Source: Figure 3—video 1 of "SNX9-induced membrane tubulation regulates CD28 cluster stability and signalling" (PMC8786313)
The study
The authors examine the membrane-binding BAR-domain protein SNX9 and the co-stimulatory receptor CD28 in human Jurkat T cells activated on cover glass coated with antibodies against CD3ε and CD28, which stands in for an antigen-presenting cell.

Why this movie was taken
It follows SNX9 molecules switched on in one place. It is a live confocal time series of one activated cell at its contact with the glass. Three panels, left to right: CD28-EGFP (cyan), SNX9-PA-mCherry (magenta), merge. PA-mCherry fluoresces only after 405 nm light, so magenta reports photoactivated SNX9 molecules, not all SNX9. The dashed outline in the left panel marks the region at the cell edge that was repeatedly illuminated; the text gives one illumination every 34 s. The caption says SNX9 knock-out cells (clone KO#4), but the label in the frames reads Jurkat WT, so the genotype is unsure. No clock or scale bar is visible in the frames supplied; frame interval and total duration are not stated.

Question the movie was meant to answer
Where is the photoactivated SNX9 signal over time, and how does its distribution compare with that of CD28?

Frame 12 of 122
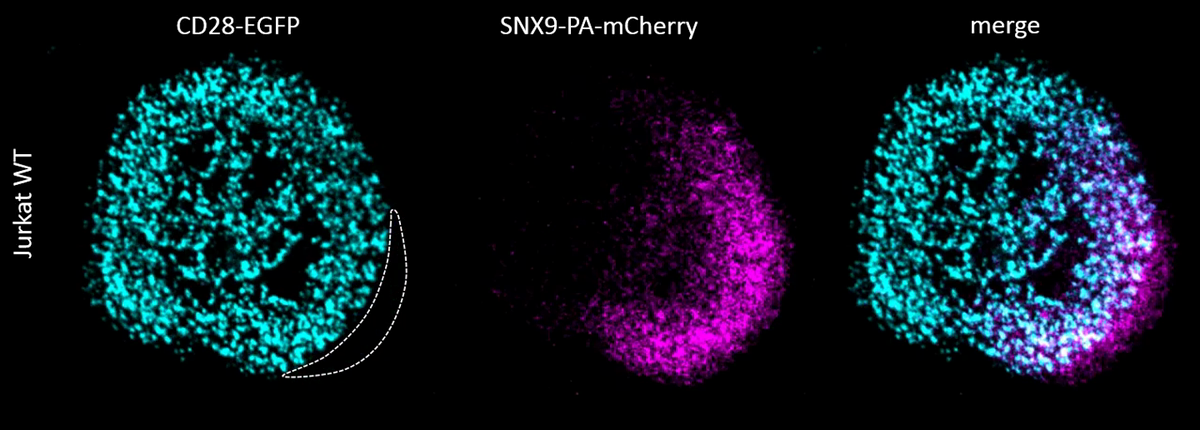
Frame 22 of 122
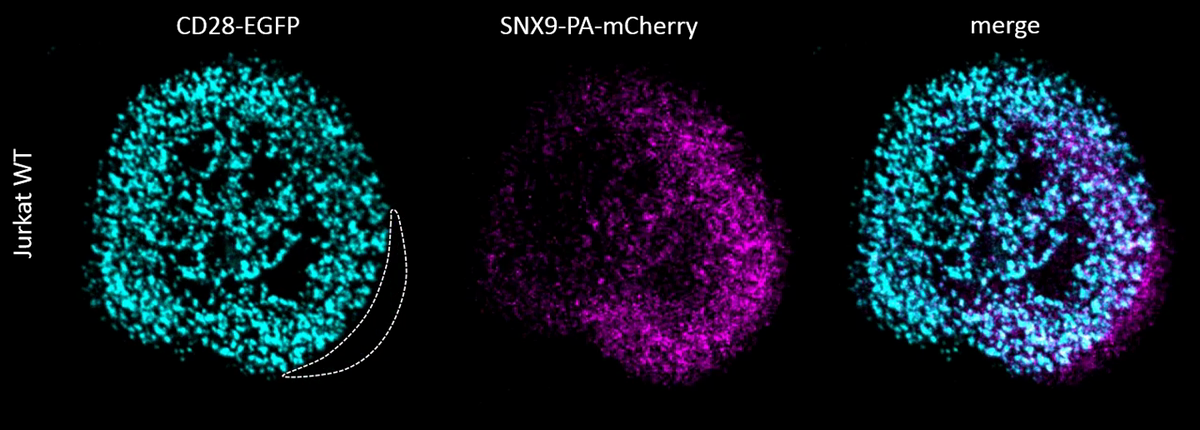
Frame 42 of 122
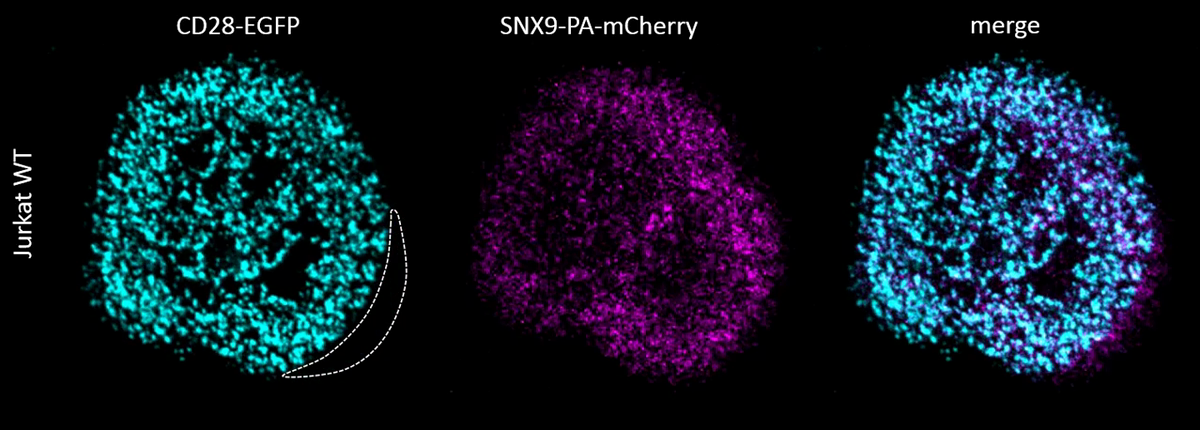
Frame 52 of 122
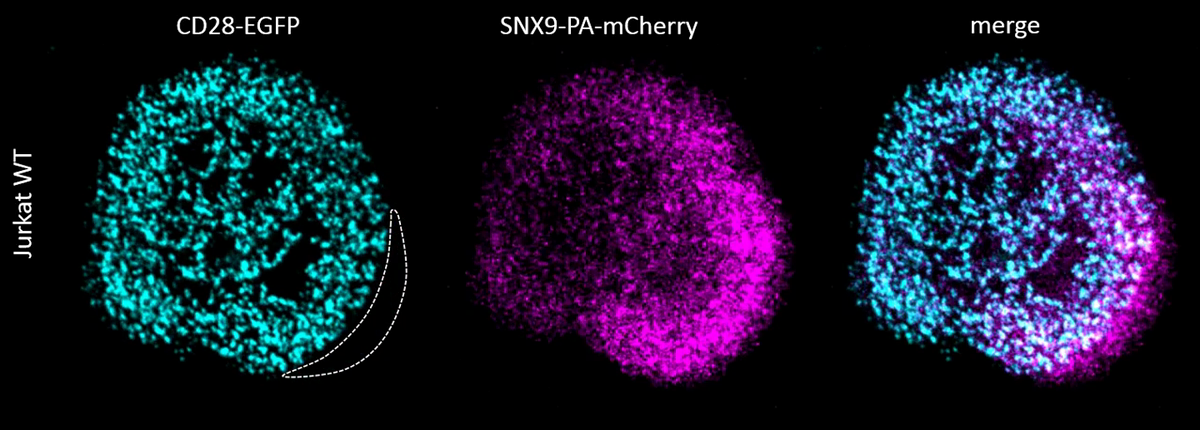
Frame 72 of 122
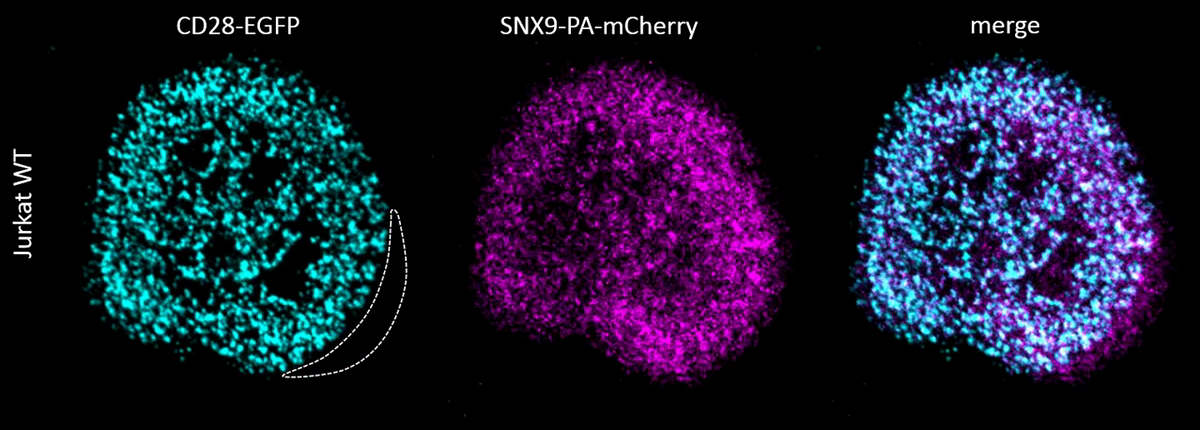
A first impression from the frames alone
SNX9 still follows the pre-flash CD28 pattern in a rim where CD28-EGFP is dark. Frames: CD28-EGFP disappears from the outlined rim by frame 12 and never refills, while SNX9 signal reaches the cell edge. Earlier notes found that its grains fall where CD28 puncta stood at frame 1. Known: 405 nm light can bleach EGFP, and the repeated flashes would keep this rim dark. Inference: the receptor clusters probably persist unseen and still organise SNX9, so SNX9 could act as a readout of clusters whose own label is gone. It also means the match there cannot come from EGFP bleed-through. Lasting membrane shape or lipid patches under the old clusters could give the same match.

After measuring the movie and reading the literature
SNX9 still marks receptor clusters whose label bleached
In one activated T cell, a laser flash erases the green glow of CD28 receptor clusters at the cell edge, yet newly lit SNX9 protein is still found where those clusters stood, most simply because the clusters are still there and only their label was destroyed.

What could not be tested comes first. No movie carries a second CD28 label that survives 405 nm light, or a cytosolic PA-mCherry control. So the match below is seen; its cause is inferred, in one cell.

CD28 gathers into clusters where a T cell touches activating glass, and SNX9 is known to collect at them. Here 405 nm light switches on SNX9-PA-mCherry at the cell edge while CD28-EGFP there goes dark. The first reader claimed that SNX9 nevertheless keeps to the pre-flash CD28 pattern. In this cell that is correct, in 11 of 11 post-flash images.

Only 12 distinct images exist. Rim green falls from 61.0 to about 2 and stays there, while red is 37-112. Frame-1 CD28 predicts rim SNX9 with r = 0.37-0.45; shifted maps never exceed 0.22, and eroding the mask or rotating the map does not undo it. The images' average gives 0.71, against 0.78 in neighbouring unbleached cell.

Bleed-through is excluded, because red was nearly zero when green was bright. Reddening of EGFP is harder to dismiss, since part of the pattern's amplitude does not follow mean red; but the same holds outside the dark rim, and the far side gains the pattern as red arrives.

The ordinary explanation is best: bleaching kills the dye, not the receptor, and clusters elsewhere hardly move (r 0.95 to 0.86). Three results do not help it. Newly activated SNX9 follows the old map weakly after flash 2 (r = 0.17) and not after flash 3 (0.03). Where CD28 is visible, late SNX9 fits frame-1 CD28 better than recent CD28 (partial r 0.21 against 0.06), though the earliest SNX9 does too, so image quality may explain it. And a lasting membrane site would look the same. In one companion cell each, CD28 matches SNX9 (0.22-0.31) and TCR zeta does not, which speaks against a generic contact footprint. "Still organise SNX9" is therefore untested.

The paper reports the SNX9-CD28 overlap, its stability and slow CD28 recovery, and Fig 3B displays the magenta-only rim, without comment that I found. Fig 3 supplement 2 and Fig 2 supplement 2 do not analyse it. One methodological point follows: with a GFP-defined mask, rim SNX9 on bleached clusters would count as cytosol if the rim was included, which is unstated. The finding is real in one cell but expected.

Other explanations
1. Lasting membrane shape, lipid patch, tubule, SNX9 scaffold or glass-contact footprint holds SNX9, not CD28 (about 17%). For: SNX9 binds phosphoinositides and curved membrane (abstracts only), the paper sees tubules at CD28 clusters, and the old map predicts SNX9 better than the current one (confounded by image quality). Against: in one control cell TCR zeta does not match SNX9, so a generic membrane or contact footprint is less likely. Not separable from persisting CD28 here.
2. EGFP turned red by light (about 3%). For: EGFP redding is documented, and the amplitude of the rim pattern has a large part that does not scale with mean red. Against: the same constant part occurs outside the dark rim; the far side gains the pattern as red arrives (r 0.10 to 0.44; amplitude against mean r = 0.98) although green CD28 does not visibly refill the rim; red peaks just inside the dark rim.
3. EGFP bleed-through (under 1%). With bright CD28 at frame 1, red is 0.1-0.25; later rim green is about 2 and red 37-112. For: a weak frame-1 red-green correlation in the rim (r = 0.21), at negligible intensity.
4. Display, chroma leakage or misregistration (about 2%). Different panels were used, and the match survives removal of residual green, which does correlate with same-image red (r 0.13-0.40) but not with old CD28.
5. CD28 lost from the rim with SNX9 left behind (about 2%). No direct test; the paper reports little CD28 internalisation.

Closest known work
Nearest: PMC8786313 (opened; the source). It shows SNX9 co-localising with stable CD28 clusters, exchanging between them and staying for 10 min, and CD28 clusters refilling after bleaching. Left as new: only the measurement that SNX9 in the bleached rim matches the pre-bleach CD28 map, in one cell.
PMC9895440 (opened, passages only): SNX9 in CD8 T cell exhaustion; cites the source on CD28 cluster stability; no bleaching test in those passages.
PMC11703918 (opened; words FRAP, photobleach, CD28 cluster gave no match): CD28 and Lck dynamics.
PMC7405548 (opened, passages only): EGFP green-to-red photoconversion, for the artefact rival.
PMC5481832 and PMC5674896 (abstracts only): SNX9 recruitment by phosphoinositides and curvature at endocytic sites.
PMC3557157 (abstract only): fluorescence loss with repeated local illumination; general method.

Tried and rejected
Bleed-through, chroma leakage, misregistration and chance texture were rejected with shifts, rotations and residual-green removal; redding as the main cause made unlikely.
Not kept: that each flash freshly rebuilds the pattern (r = 0.17 after flash 2, 0.03 after flash 3). Not kept: Fig 5-video 2 as a replicate (mask overlaps outline). Not kept: absence of refilling as proof of zero CD28 exchange (clipped display, repeated flashes, slow recovery in the paper).
Old-against-current CD28 test did not favour current receptor and is confounded by the cleaner frame-1 image.
First attempts on the control movies ran out of memory and were redone.

